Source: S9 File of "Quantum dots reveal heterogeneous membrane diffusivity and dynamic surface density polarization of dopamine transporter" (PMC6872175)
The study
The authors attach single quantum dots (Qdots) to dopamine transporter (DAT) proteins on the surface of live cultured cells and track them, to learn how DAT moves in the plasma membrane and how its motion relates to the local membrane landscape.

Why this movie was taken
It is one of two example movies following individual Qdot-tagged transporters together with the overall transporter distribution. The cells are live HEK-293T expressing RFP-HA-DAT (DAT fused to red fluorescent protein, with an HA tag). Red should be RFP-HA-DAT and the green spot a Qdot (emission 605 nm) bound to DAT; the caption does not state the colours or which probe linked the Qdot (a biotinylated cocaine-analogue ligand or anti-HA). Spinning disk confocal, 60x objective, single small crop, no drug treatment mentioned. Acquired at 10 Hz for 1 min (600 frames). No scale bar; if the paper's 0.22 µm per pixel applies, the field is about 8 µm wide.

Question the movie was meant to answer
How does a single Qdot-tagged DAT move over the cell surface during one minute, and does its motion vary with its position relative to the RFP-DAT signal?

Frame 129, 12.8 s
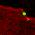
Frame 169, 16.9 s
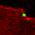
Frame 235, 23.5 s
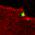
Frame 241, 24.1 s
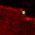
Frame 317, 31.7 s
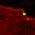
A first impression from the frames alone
The tagged DAT slows on reaching the cell edge and stays on a narrow edge-hugging track for nearly 50 s, with no visible DAT cluster beneath it. Seen: the Qdot wanders at about 0.06-0.07 µm²/s over dim RFP. At the flank it slows to about 0.003-0.015 µm²/s along the edge, apart from one faster run, and follows the RFP-DAT outline with very little sideways spread. When the Qdot blinks, the flank shows only its thin RFP edge. Established: projection of a steep wall can narrow a track but does not slow motion along the edge. Other HEK work finds DAT enriched at strongly curved edges. Inference: the edge itself, through curvature, cortical actin or a partner, restrains DAT without needing a DAT-rich domain. Another possibility is that the Qdot drags or wedges between the cell margin and the glass, so the probe and not DAT would be slowed. The Qdot shows no lasting dimming or blur there, which argues weakly against large hidden axial excursions.

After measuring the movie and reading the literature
Tagged dopamine transporter slows at the cell edge
One labelled dopamine transporter wandered freely over the cell, moved about four to five times more slowly along the cell's edge for some 49 seconds and then left at its former speed, which is the event the source paper itself plots; the only addition is that this edge looks only slightly richer in transporter than the membrane beside it.

First, what could not be tested: why the particle slows. There is no 3D track, no small-dye label, and my control with another receptor failed, because the same edge mask showed no slowing for DAT either.

The movie follows one Qdot-tagged dopamine transporter on an HEK-293T cell. For about seven seconds it wanders over dim RFP-DAT membrane, then reaches the flank of a bulge, stays there for about 49 s, and moves back inward.

Over the body D is about 0.055 µm²/s on both axes. On the flank it is 0.0124 along the edge (95% CI 0.0089-0.0165) and 0.0036 across, with only 60 nm of sideways spread; on leaving it is 0.05-0.09. Drift and repeated frames do not explain this. The slowness is not uniform: in 4 of 24 short windows along-edge D reaches the body's range.

The missing cluster holds within limits. The rim is about 1.15-1.28 times as bright as the membrane inside it, and the brightest spot nearby, about twice the rim, never holds the particle. But some excess is there, a vertical membrane also looks brighter edge-on, and these are compressed display colours.

In S8 the one mobile Qdot slows from 0.086 to 0.011 and recovers to 0.066, over RFP about 1.2 times brighter than under its fast stretches. That is 2 of 2 mobile particles, though the S8 site is the margin of a dark gap beside a bright patch, and another Qdot there sits on a red patch. These points favour the authors' wording.

Projection can thin the track but not slow motion along it. Reversal on exit argues against a permanently stuck probe; drag near the glass remains possible. DAT's conformation-dependent liking for curved membrane is favoured but unproven, and D2 receptors also show some rim signal. Latrunculin changed neither pooled diffusion nor the protrusion-to-flat ratio, so actin is less likely. Corralling along the edge cannot be told from slow free diffusion.

This is the source paper's own result. Fig 8b-e shows this movie, draws this trajectory and assigns states of 0.056, 0.013 and 0.002 µm²/s, with the final fast exit. The caption calls it transient trapping at the cell edge; Table 1 gives edge D 0.010 from 79 tracks, against 0.042 and 0.035 elsewhere. What is left is a small reservation about local DAT density and an along/across split. Interest is low.

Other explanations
1. Probe drag or wedging between margin and glass, about 25%. For: Qdots slow B-cell receptors, with substrate dependence (PMC5595841). Against: reverses on exit; filopodia and lamellipodia have higher D (0.042, 0.035) than edges (0.010) with the same probe. No direct test possible.
2. DAT-rich domain, as the Fig 8 caption implies, about 20%. Weak at this flank: rim excess only about 1.15-1.28, and the brightest spot nearby does not hold the Qdot. For it: both slow sites are somewhat brighter than the fast ones, and one S8 Qdot sits on a red patch. Nanodomains below resolution not excluded.
3. Projection of a steep or rough wall, about 10% as the whole cause. It probably explains much of the narrow track and low across-edge D, not the along-edge D.
4. Drift or repeated frames: rejected.
5. Corralling along the edge beyond slow diffusion: not shown. MSD exponents 0.64 and 0.82 fall inside simulated free ranges 0.51-1.18 and 0.65-1.13.

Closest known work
Nearest: PMC6872175 (source, opened): same particle, slowing and exit. Left as new: only the along/across split and the mild RFP excess at this flank.
PMC5511133 (opened, passages): wild-type DAT enriched in filopodia and cell edges of HEK293 cells, dependent on outward-facing conformation; location rather than mobility in the passages read.
PMC3183067 (opened, passages): projection bias on tubes; longitudinal steps unaffected; not DAT.
PMC5595841 (opened, passages): Qdots slow B-cell receptors; supports the probe rival.
PMC12921695 (opened, passages): later Qdot tracking of DAT and D2S, less mobile when colocalised; no edge result in the passages seen.
PMC5622129 (abstract only, not opened): DAT nanodomains of about 70 nm in neurons.

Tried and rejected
Repeated frames and drift as causes. Defocus as the whole cause: gradual 5-25% dimming with partial recovery, weak evidence either way. D2DR edge-versus-interior control: failed its positive control, since DAT in S1 showed no edge slowing either; the S1 mask followed filopodial tips. Along-edge corralling: within the free-diffusion range. The brief's 'about 300 distinct frames' is not supported by byte identity or parity. A first S8 tracker jumped between spots and was replaced by masking the two rim Qdots.

